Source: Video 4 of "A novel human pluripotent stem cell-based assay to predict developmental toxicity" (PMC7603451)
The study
The authors grow human induced pluripotent stem cells as 3D embryoid bodies (EBs), one per well of a conical-bottom 96-well plate, direct them towards cardiomyocytes, add test chemicals from day 1 to day 6, and on day 7 score each EB for contraction (none, partial, or whole sphere) and measure its size.

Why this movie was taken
It most likely shows one EB exposed to 1.3 µM epoxiconazole, the lowest concentration tested, to be compared with a separate control movie. The line is probably IMR90-1 or IMR90-4; which one is not stated. Transmitted-light microscopy, no fluorescent marker. The dark mass in the bright circle of the well is the EB. Single panel; red scale bar at lower right, its value not legible; no printed clock, frame interval not stated.

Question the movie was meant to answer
Does the exposed EB contract, and if so, which part of it moves, how often and how regularly?

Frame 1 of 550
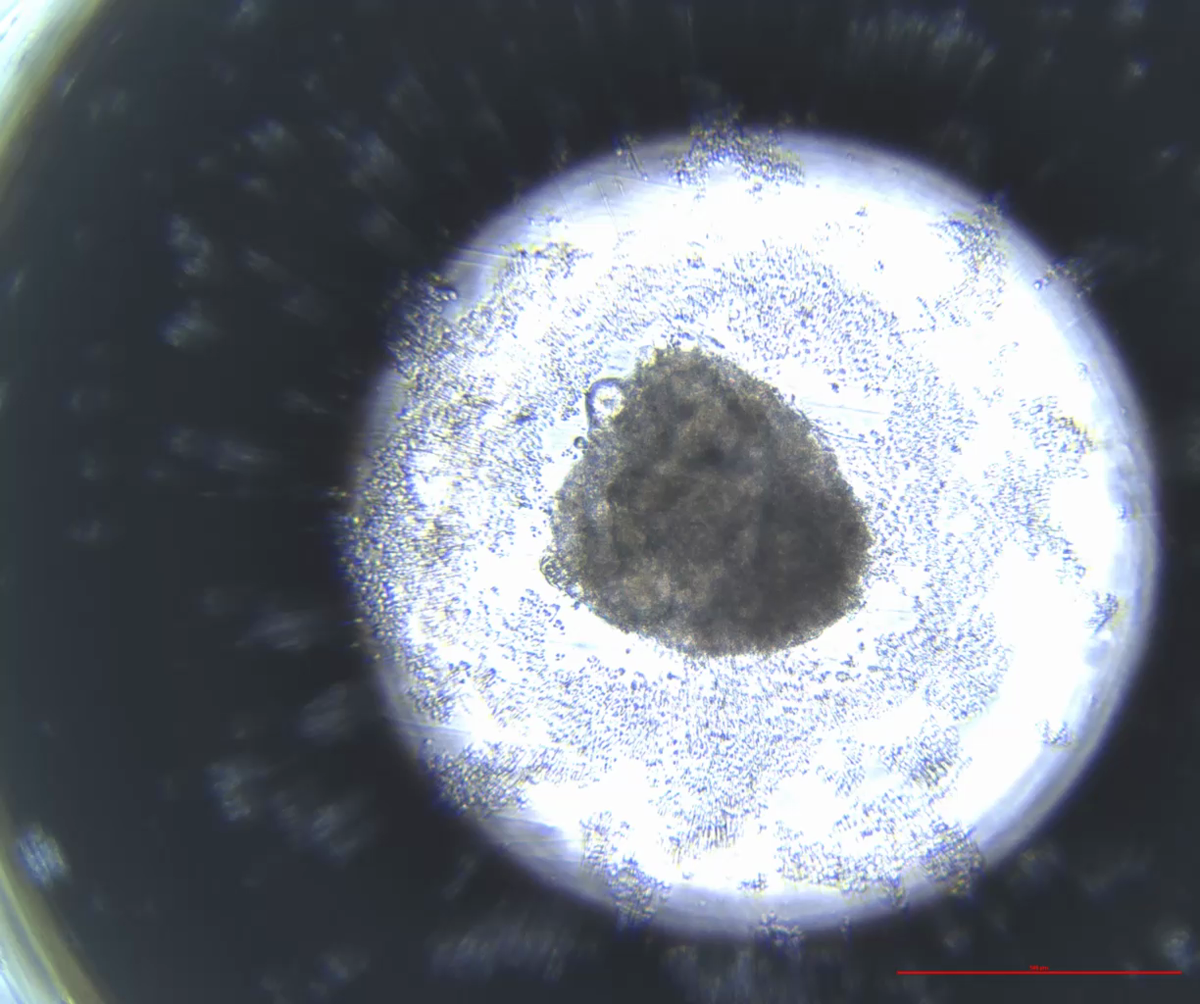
The embryoid body (EB) is a single compact aggregate of cells descended from human induced pluripotent stem cells, probably a mix of cardiomyocytes and other cell types after a week of directed differentiation. In such cultures, Wnt activation followed by inhibition typically drives cells through mesoderm to cardiac progenitors, which assemble sarcomeres and couple through gap junctions. A spontaneous action potential then lets calcium in, the sarcoplasmic reticulum releases more, myosin pulls on actin, and the wave spreads to coupled neighbours. Beating therefore tests differentiation, excitability and coupling together. Epoxiconazole, a triazole fungicide, inhibits fungal CYP51 and can disturb human sterol and probably retinoid metabolism; the movie asks whether, at the presumed lowest dose, the EB still beats, and over how much of its mass.

At this moment the EB is intact and cohesive, too thick to transmit much light, and a rounded triangle of about 530 by 470 µm if the scale bar reads 500 µm, as it appears to. Its thinner, paler margin has loose rounded cells and one clear, thin-walled vesicle about 70 µm across. That is about three times the width of the rounded cell beside it, so a fluid-filled epithelial cyst is more likely than a bleb from one cell. The many small particles around it are probably shed or dead cells and debris, common in EB culture and not by themselves evidence of toxicity. One still cannot show contraction, so this shape is the reference; the vesicle and margin should reveal any pull.

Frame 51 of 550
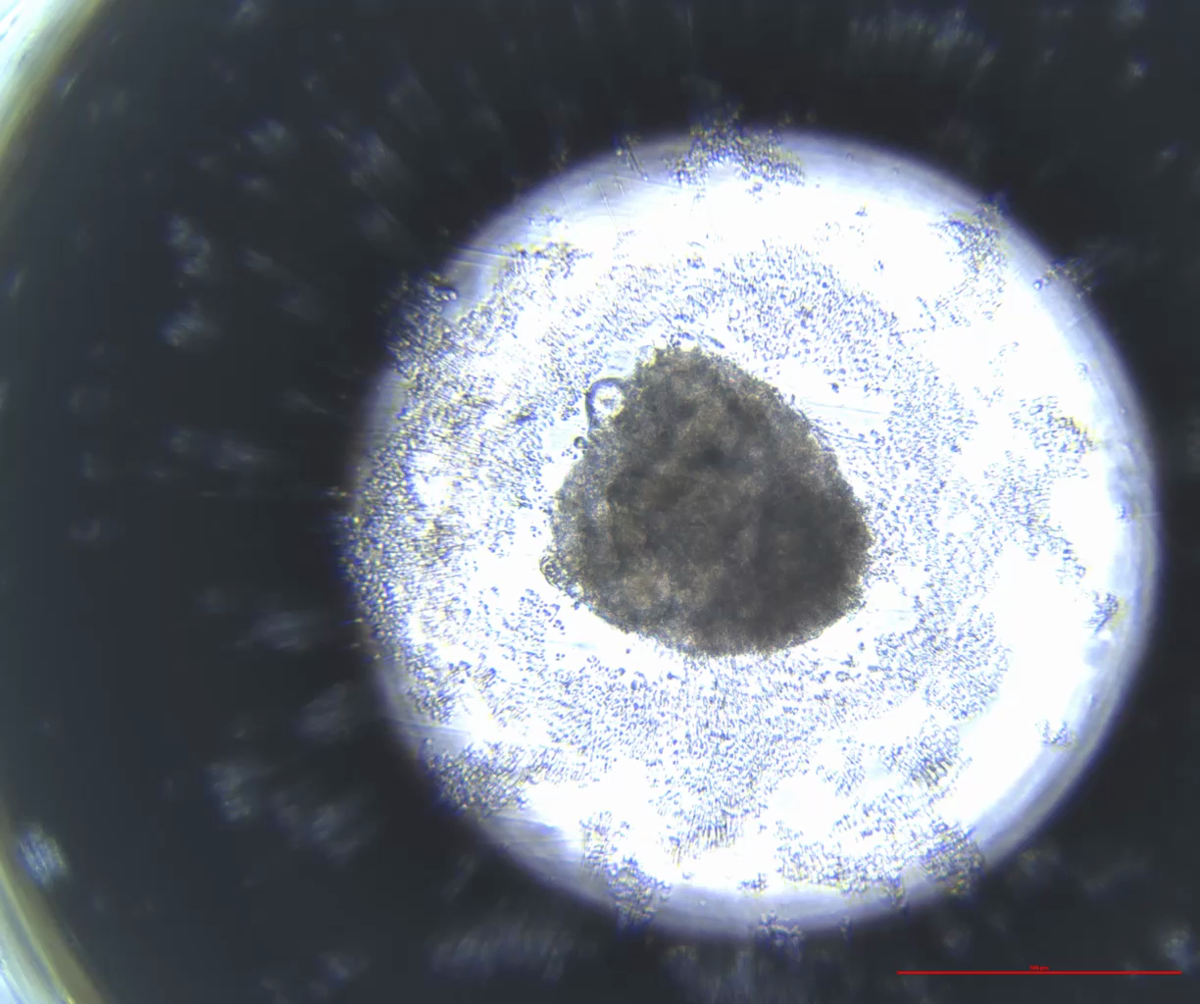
The EB stays mechanically at rest over this stretch: its outline, inner texture, marginal cells and thin-walled vesicle hold the positions they had at the start in every frame, with no visible inward pull or shape change. Any cardiomyocytes inside are therefore either relaxed throughout, with cytosolic calcium low and myosin largely detached from actin, or are shortening too weakly to move the surrounding non-contractile tissue.

This does not yet distinguish a pause between beats from an EB that cannot beat. Young stem-cell-derived cardiomyocytes often fire slowly or in bursts, and another EB filmed in the same study rests for about 100 frames between beats, twice the length of this stretch. The stillness is thus not evidence that epoxiconazole blocked differentiation or excitability. It does provide a stable resting shape, so a later brief displacement that returns to this position would point to contraction rather than drift.

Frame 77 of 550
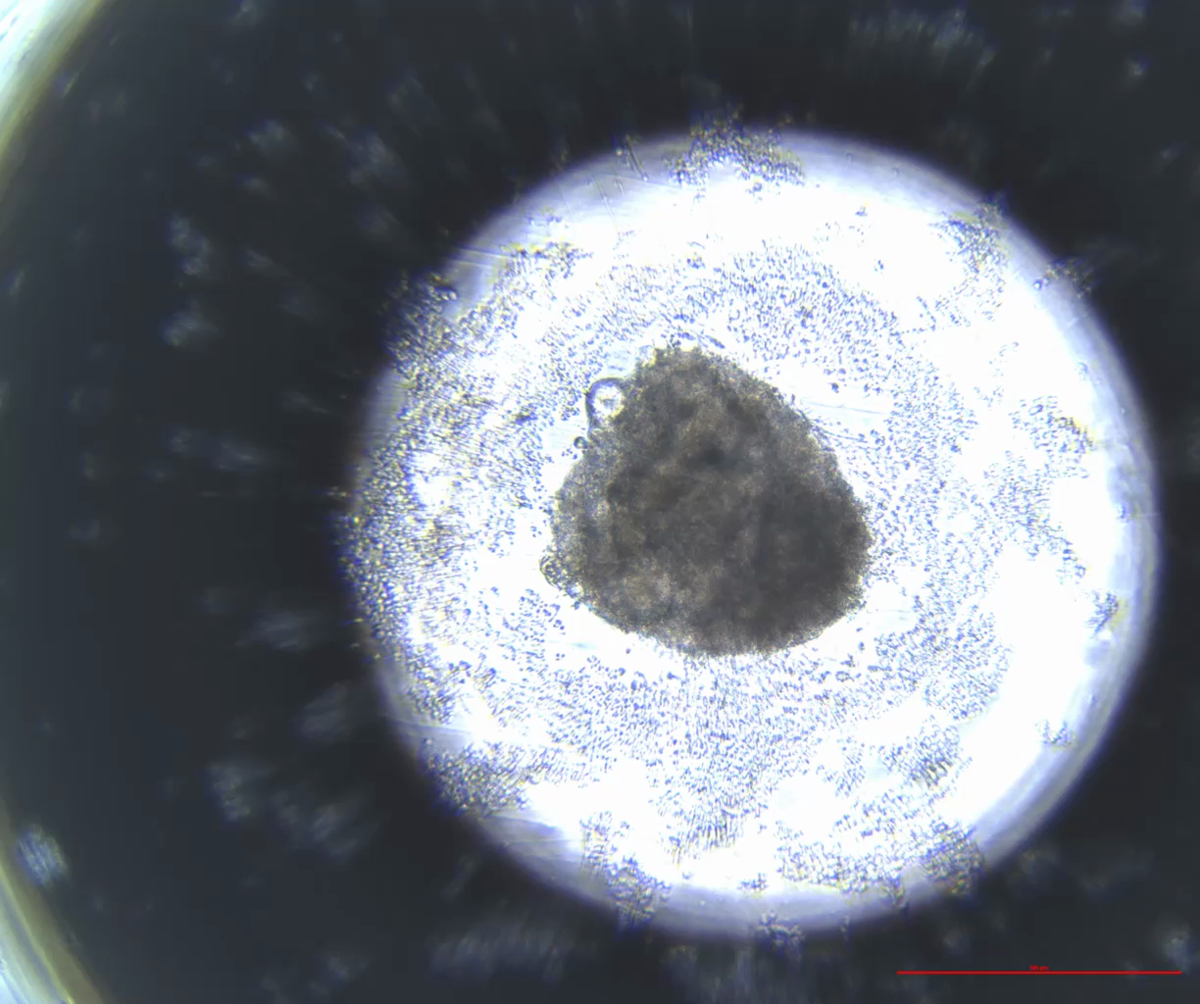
The EB remains mechanically quiet. Its outline, its internal texture, the loose cells on its pale margin and the thin-walled vesicle all keep their resting positions at closely spaced moments through this stretch, so no part of the tissue visibly shortens or is pulled. This makes a large, whole-sphere beat during the interval less likely than before. If the movie runs at an ordinary video rate, which is not stated, a typical twitch with its slower relaxation would be hard to miss.

A long pause between spontaneous action potentials would still look like this. So would a small cardiomyocyte patch buried in the thick, opaque core, where stiff non-contractile neighbours could absorb the strain before it reached the margin. Failed cardiac differentiation is a third possibility. The stillness does not separate these, and it cannot be attributed to epoxiconazole without the matching control.

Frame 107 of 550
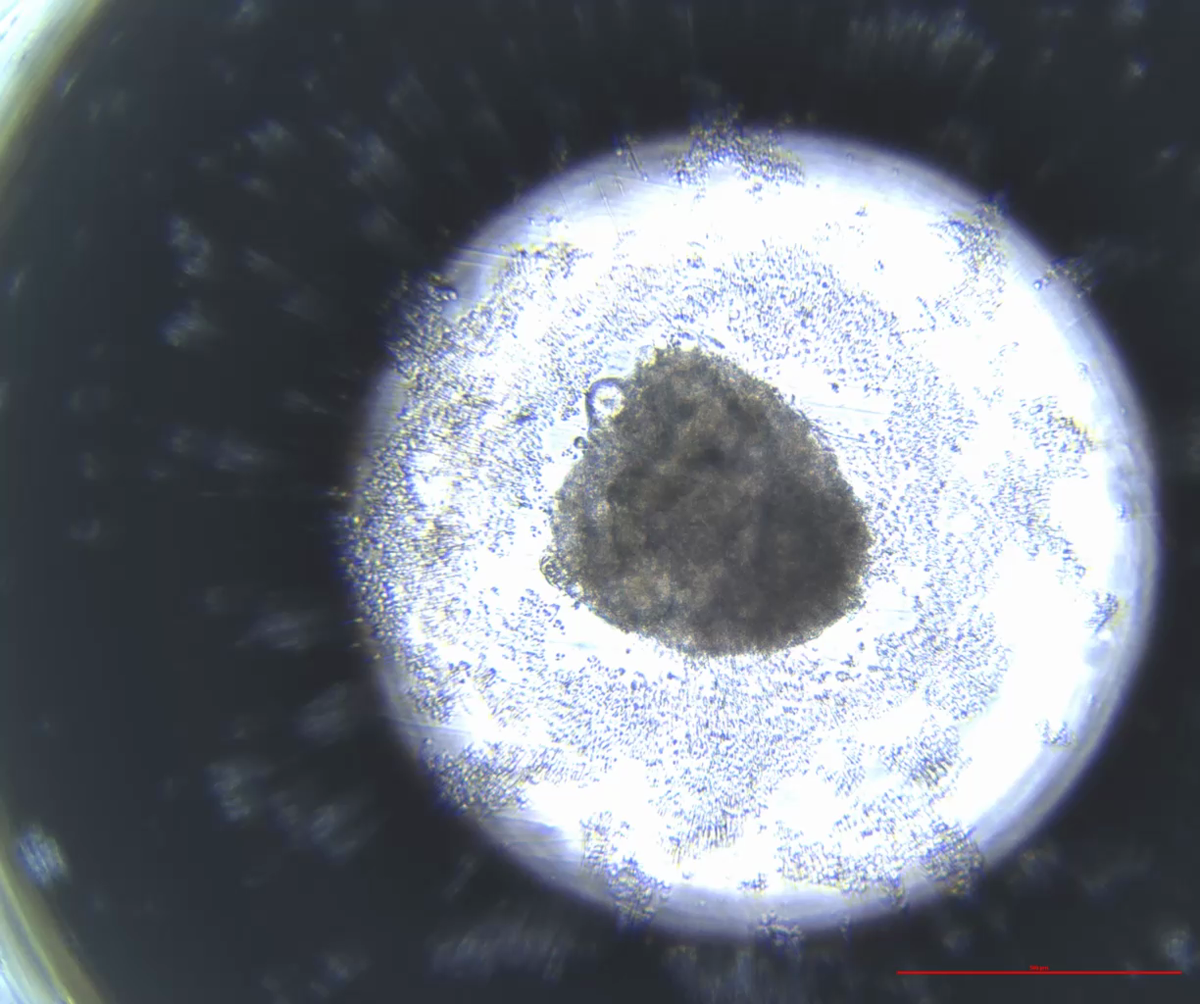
The EB still shows no contraction: through this interval its outline, the dark patches in its core, its loose marginal cells and the vesicle stay in their resting positions in every frame, with no displacement and recovery that would mark a beat. The vesicle and the clump of rounded cells on the pale margin are weakly held and should be easy to displace, so any force reaching that side of the EB moves it by less than about 1 µm. Other EBs filmed in the same study shift by roughly 5 µm at their edge when they beat.

About a fifth of the movie has now passed without a visible beat. That weakens the case for rapid, regular, whole-sphere beating, although a slow pacemaker, bursts separated by long silences, or a small patch deep in the core all remain possible. The tissue also stays cohesive, with no visible shedding or collapse, so the quiet is not accompanied by acute breakdown of the EB.

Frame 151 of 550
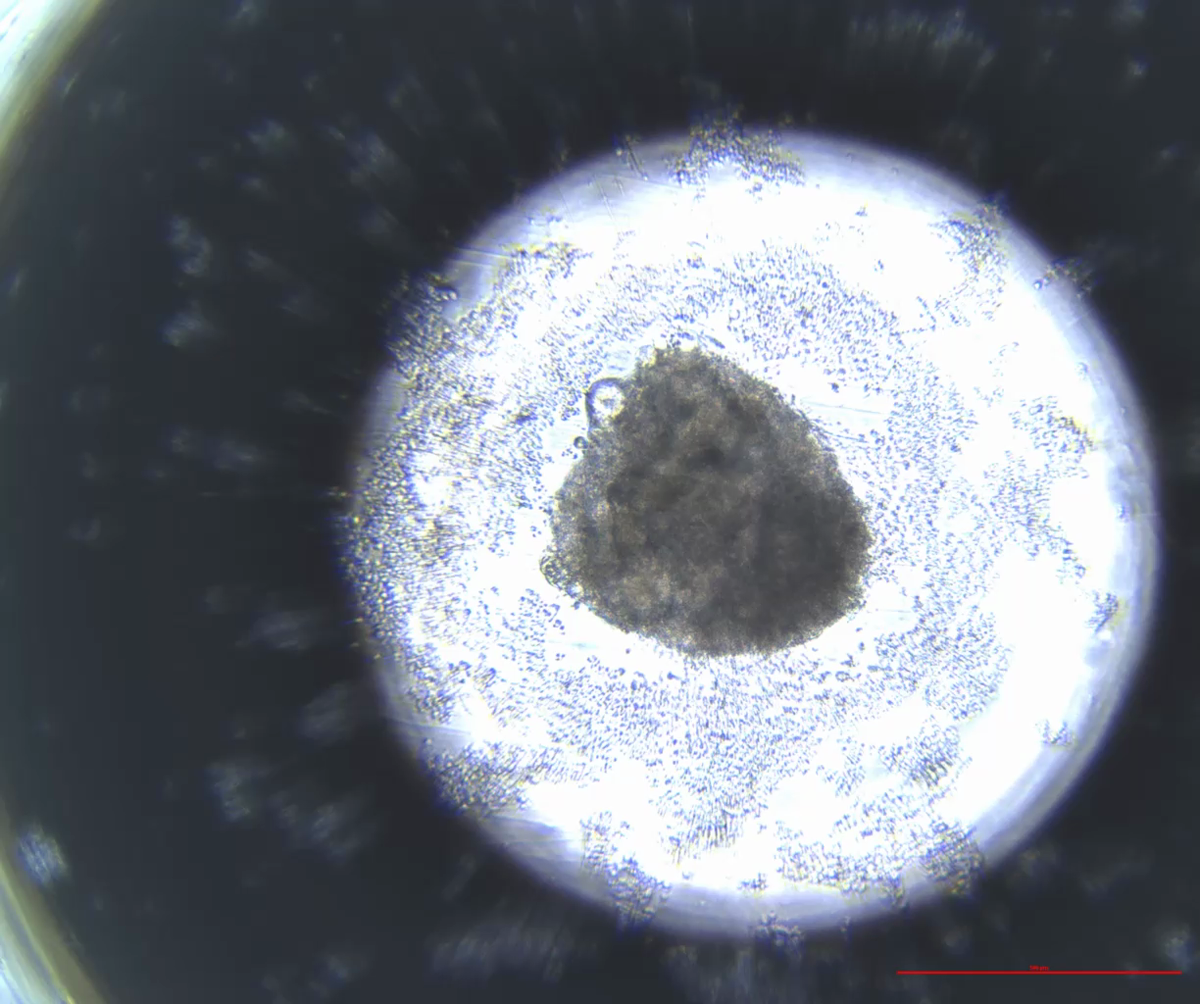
The EB remains at rest, with no visible beat over this stretch. Its outline, its pale margin with the clump of rounded cells, and the thin-walled vesicle all stay in place, and no part shortens and then recovers. The dark core looks slightly smoother by the end, but with no shift of the margin this is more likely video compression than tissue movement.

More than a quarter of the movie has now passed without a detectable contraction, which further weakens the case for frequent, whole-sphere beating. Slow or intermittent pacemaking still fits, as does a cardiomyocyte patch too small or too deep to move the surface. If the EB does contain excitable cardiomyocytes, a later beat should appear as a quick displacement from this very stable resting shape, followed by a return to it. The vesicle also keeps its size, so there is no sign of swelling or bursting that could be mistaken for contraction.

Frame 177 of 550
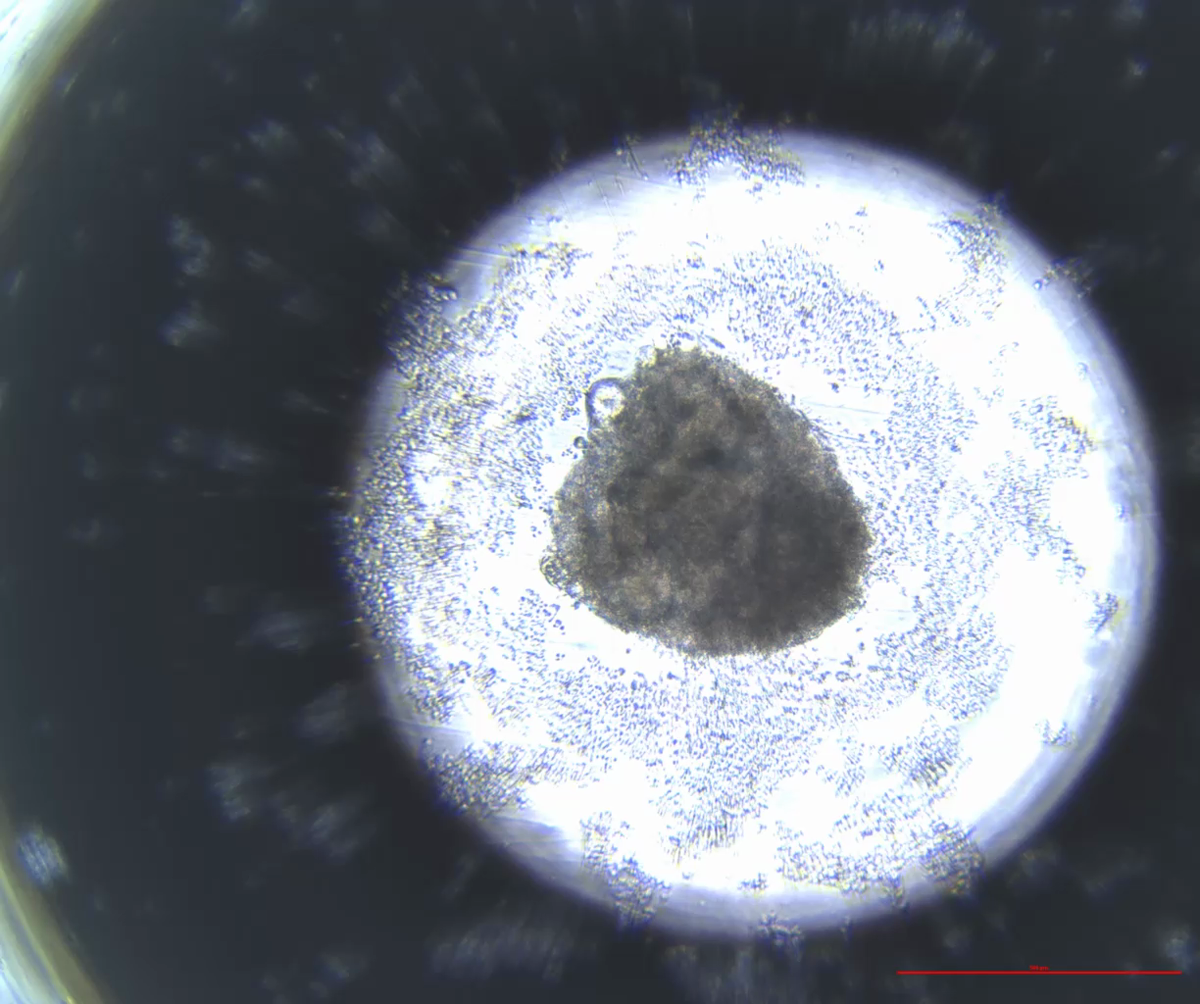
The EB stays at rest, with no detectable beat. Its outline, the dark patches in its core, the clump of rounded cells and the vesicle on its pale margin keep their positions at each moment compared. The core texture sharpens slightly, but no structure is displaced, so this is not evidence of shortening.

Nearly a third of the movie has now passed, and the resting shape shows neither twitch nor slow drift. The lack of drift suggests that no sustained contracture or progressive relaxation large enough to reshape the EB is under way. Any cardiomyocytes present are therefore probably relaxed at these moments, or pulling too weakly to strain the surrounding tissue. Infrequent beats or a small, buried contractile patch remain possible, so the quiet still cannot be read as an effect of epoxiconazole.

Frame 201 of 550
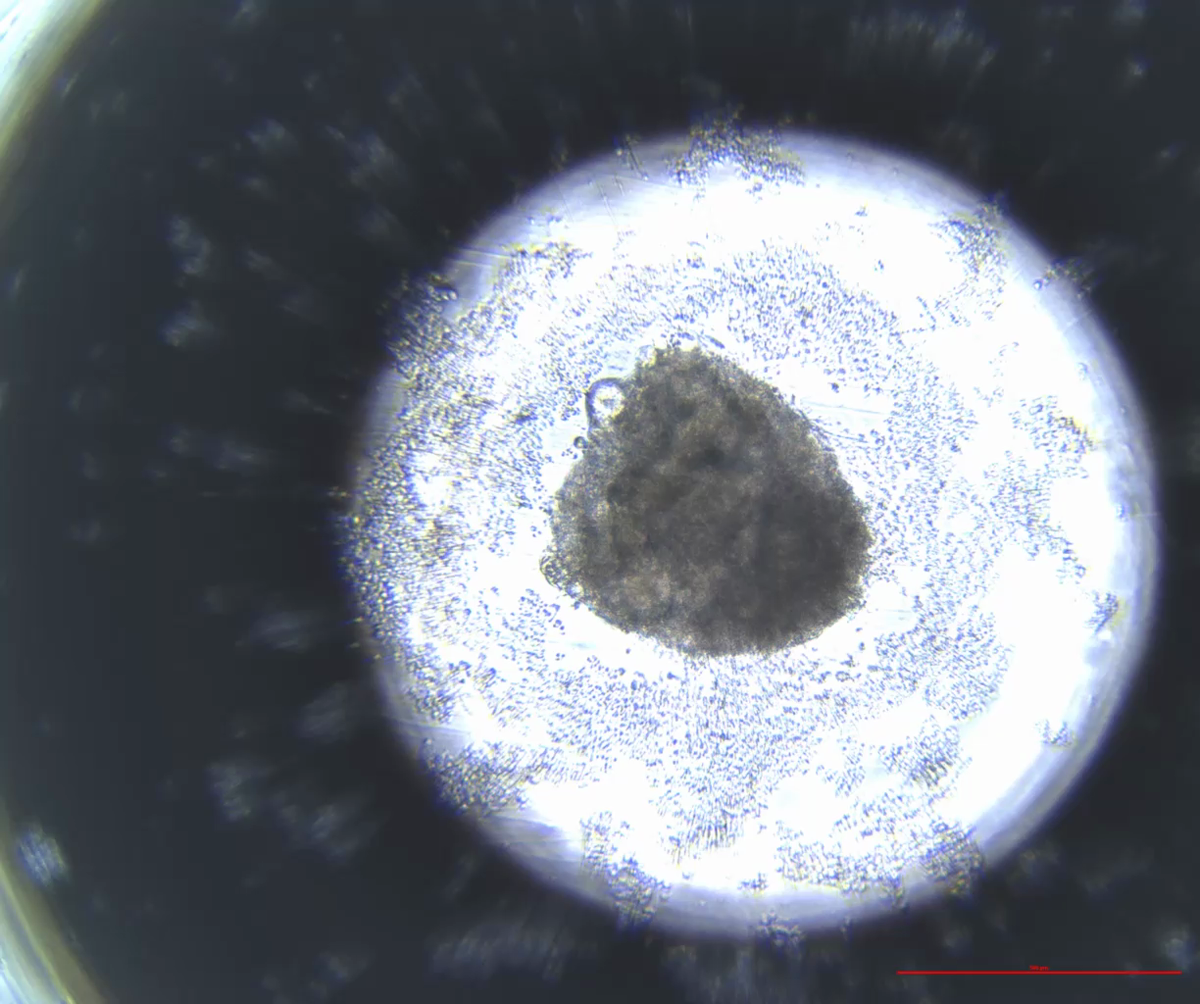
The EB did not visibly change: its outline, the dark patches in its core, the marginal cell clump and the vesicle all hold their resting positions, with no displacement and recovery that would mark a beat.

The particles just outside the tissue also stay in place. A strongly beating EB would probably nudge loose material at its edge or stir the medium around it, so their stillness agrees with the lack of surface movement. This is only weak support, because many of the particles may be settled on or stuck to the well wall.

More than a third of the movie has now passed without a detectable contraction. Frequent whole-sphere beating looks increasingly unlikely for this EB, but rare beats, or a patch of cardiomyocytes too small or too deep to strain its surroundings, are not excluded.

